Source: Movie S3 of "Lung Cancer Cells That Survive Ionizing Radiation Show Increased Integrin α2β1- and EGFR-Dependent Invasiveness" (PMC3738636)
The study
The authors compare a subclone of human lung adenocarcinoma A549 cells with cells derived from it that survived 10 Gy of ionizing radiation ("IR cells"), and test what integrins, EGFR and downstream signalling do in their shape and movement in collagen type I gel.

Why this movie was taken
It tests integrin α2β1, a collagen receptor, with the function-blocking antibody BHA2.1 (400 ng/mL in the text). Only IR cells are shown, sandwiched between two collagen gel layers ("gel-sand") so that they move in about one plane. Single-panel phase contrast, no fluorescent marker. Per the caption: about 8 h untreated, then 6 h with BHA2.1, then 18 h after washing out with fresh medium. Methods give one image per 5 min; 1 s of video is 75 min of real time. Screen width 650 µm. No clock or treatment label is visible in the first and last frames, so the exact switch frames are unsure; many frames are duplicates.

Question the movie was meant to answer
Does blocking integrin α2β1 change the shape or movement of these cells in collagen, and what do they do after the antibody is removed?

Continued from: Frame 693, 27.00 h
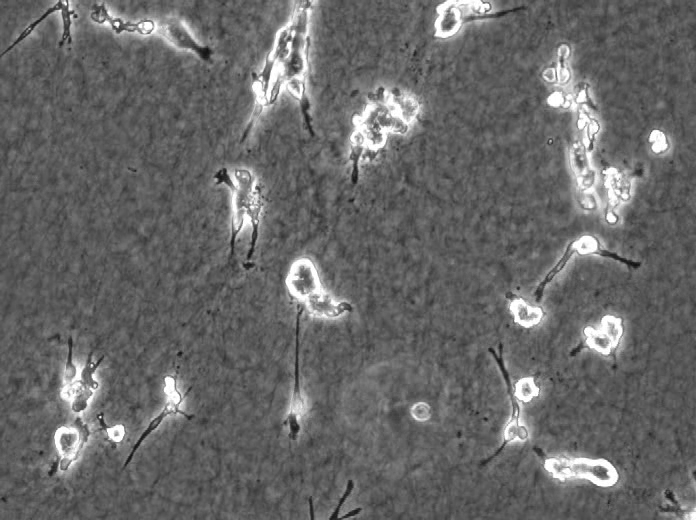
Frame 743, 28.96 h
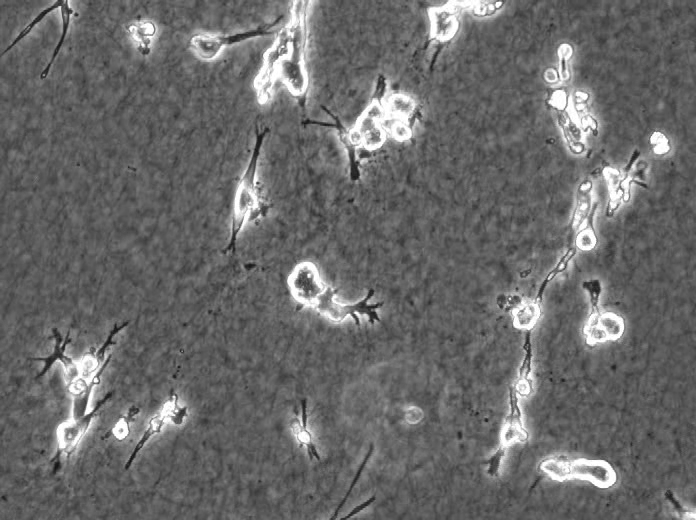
The IR cells now combine regained collagen grip with splitting, contact and repolarisation. The central cell's thread is lost by 27.3 h, and the material left at its far end shortens into a small body that by 29.0 h has arms at both ends, spanning about 55 µm. This separated cell or motile fragment therefore holds collagen by itself. The central cell, freed of that link, compacts by 27.7 h, then builds a splayed fan from its side lobe.

On the right, a cell extends down from the cluster, meets the braced cell by 28.0 h and parts from those above by 28.6 h. The braced cell loses its outer arm, while cells below link into a chain, perhaps guided by fibrils aligned by traction.

The cell above the central one becomes a spindle about 120 µm long after briefly contacting its upper neighbours. Elongation held between two opposite tips fits restored α2β1, though other receptors could contribute and how long those anchors last is not yet shown.

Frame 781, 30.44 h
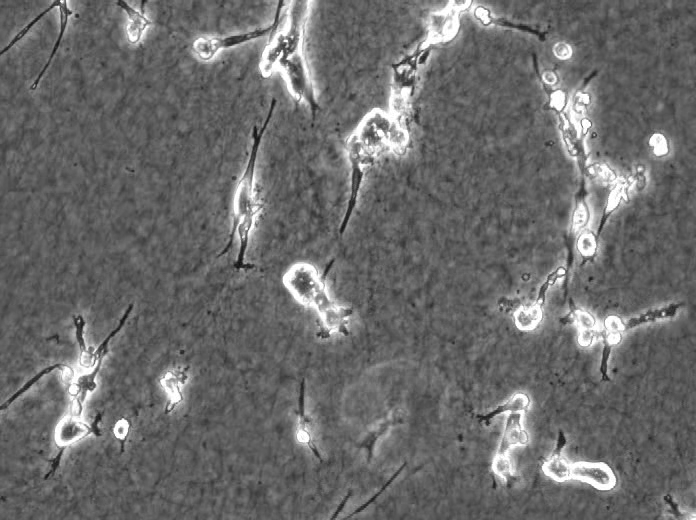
The IR cells have regained long collagen-anchored arms, but these still compete and fail. The central cell resolves its fan into one curved arm of about 65 µm by 29.93 h, then loses it by 30.44 h without its body following, so extension again outpaced useful traction. The clump above drops its side arm by 29.46 h and steadily grows its lower one to about 75 µm, while the upper-edge group extends down to meet it by 30.2 h.

The 120 µm spindle stays anchored and adds a second lower process beside the first, reaching a remnant in the gel. On the right, the chain was transient: its lower link fails by 29.46 h and those cells compact. The neighbouring rounded pair instead grows a side arm of about 55 µm, then a lower one. The separated small body keeps two opposed arms.

Such widespread new extension supports a largely reversible α2β1 block, though contributions from other receptors remain untested here.

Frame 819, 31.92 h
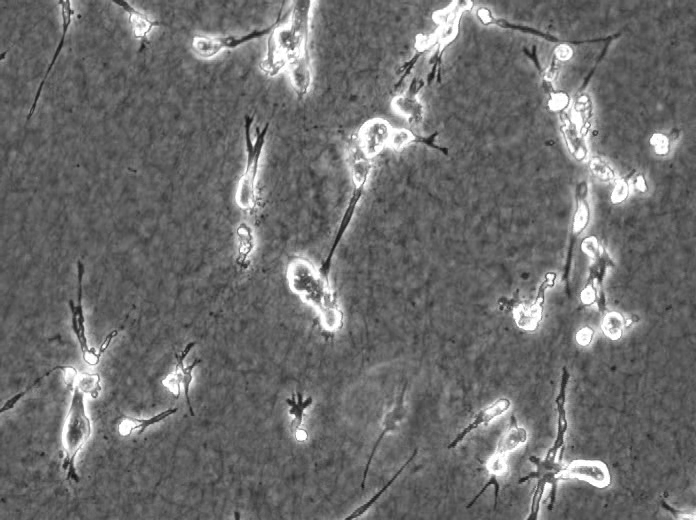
The IR cells, now near the end of the planned 18 h washout, extend strongly while other anchors fail, so restored grip still means rapid turnover. The lower-right cell with the long refractile lobe grows its upper arm steadily from about 30 to 90 µm and adds arms below, yet the lobe stays put, so protrusion again precedes traction. The clump's lower arm reaches the central cell by about 31.2 h, as its link to the upper-edge group fails. At upper right, a process roughly doubles to 130 µm and meets another cell's tip.

The 120 µm spindle fails after about two hours of holding: its lower half beads by 31.2 h and parts by 31.7 h, while its upper end forks. The right-hand pair loses both arms by 31.7 h as a neighbour moves up to join another cell. The separated small body swaps its opposed arms for a splayed fan. Actin protrusion and restored α2β1 probably sustain this exchange, with other receptors possibly contributing.

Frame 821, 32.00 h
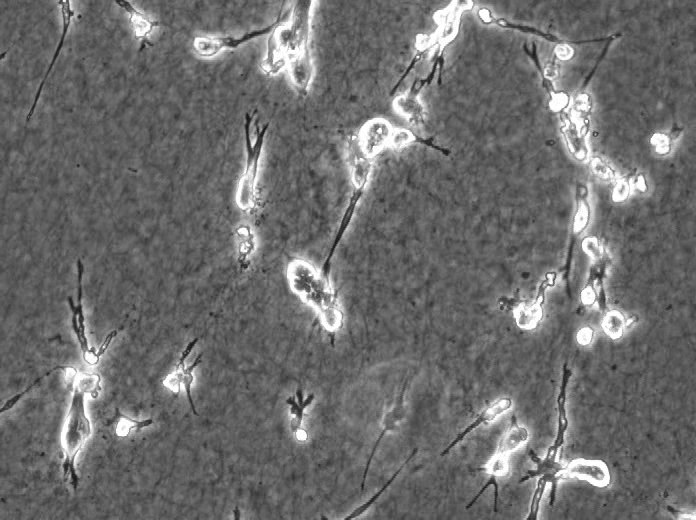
In this last brief interval, the IR cells keep exchanging collagen anchors, with fast release set against slower extension. A small lower-left cell draws its side arm in from roughly 50 to 25 µm within a single imaging step, while a short dark process appears on its opposite side. The tip bonds probably failed and actomyosin tension recoiled the arm, while actin assembly began testing another direction. Meanwhile the oblique spindle at lower right gains several micrometres at its tip, and the central cell puts out a short lower process. The clump above resolves its forked side arm into one tip. Most other long arms hold.

Taken as a whole, blocking α2β1 was followed by widespread loss of long arms and compaction, and washout by their slow, uneven return. That supports α2β1 as a major, reversible grip on collagen, with other receptors or residual α2β1 probably sustaining the exceptions. Without a control antibody here, handling effects are not fully excluded.

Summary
The IR cells move by extending actin-driven arms, gripping collagen through integrins and pulling with actomyosin; these molecular steps are inferred, since phase contrast shows only shape. Untreated (0–7.6 h), many cells held long, forked arms and constantly exchanged them: the long spindle reached about 260 µm, lost its advancing end by 6.05 h, and snapped its rear forward at 7.0–7.1 h. The first view after the BHA2.1 title (8.20 h) is almost identical to the last untreated one, so the title probably replaced little real time. Arms then failed from the very next image, most cells were rounded or lobed by about 8.7 h, and the central cell lost its last long arm by 9.95 h. Protrusion continued until 14.36 h, mostly as short, failing arms. After the washout title (14.44 h), recovery was slow and uneven: one small cell became a 125 µm spindle by 18.5 h, and more cells followed through 21–32 h. Arms still collapsed, but cells replaced them. Some bodies followed their arms; many, including the central cell's, did not.

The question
The movie answers clearly for shape and partly for movement. Blocking α2β1 was followed within half an hour by near-synchronous loss of long arms and compaction, sustained to 14.36 h, with little body movement. How fully each outline fills its convex hull (1 means no arms or branches) averaged 0.75 untreated, 0.86 under antibody, 0.82 in the first 4 h of washout, 0.75 by 23.5–27 h and 0.68 by 27–32 h, so arms and branching returned to at least the untreated level, although cells meeting in clumps exaggerate the late values. Outline change per hour, relative to outline length, fell by about a fifth under the block, stayed low to 18.5 h, and came back close to untreated by 23.5–32 h. That measures reshaping more than travel; net translocation recovered less evidently, best shown by the leading spindle's 70 µm advance by 21.46 h. Recovery after a second medium change argues against handling alone. The study's companion movies point the same way: over 12 h, most IR cells with integrin α2 knocked down stay round and armless (about 0.94 on the same measure), while those given control siRNA stay elongated and branched (about 0.69). Elsewhere, blocking antibodies showed that pancreatic cancer cells adhere to and migrate on collagen I through α2β1 (PMC2361410). There is still no control antibody or parental-cell comparison here, so dependence on α2β1 is strongly supported rather than proven.

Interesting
First, under BHA2.1 one upper left process advanced about 85 µm while most cells stayed compact, and that cell had also grown and lost a second arm. It may use other collagen receptors or have escaped the block; I am confident of the exception, unsure of its cause. Staining for bound antibody and integrins after imaging, then blocking other β1 integrins or DDRs, would test this.

Second, thinned shafts repeatedly parted, and separated pieces made new arms, as near 6.9 h and 29.0 h. Strong tip adhesion may let cells shed motile fragments, or these may be separating cells. I am fairly sure of separation, not identity; nuclear and membrane labels would decide.

Third, most of the collapse took less than half an hour, whereas untreated branching took some 9 h or more of washout to return. Retained antibody, slow receptor replacement or slow rebuilding of adhesions could explain this asymmetry. I am fairly sure of the asymmetry, which far exceeds any timing error from the titles, but not of its cause. Labelled antibody, surface α2 measurements and inhibition of receptor trafficking during washout could separate these possibilities.

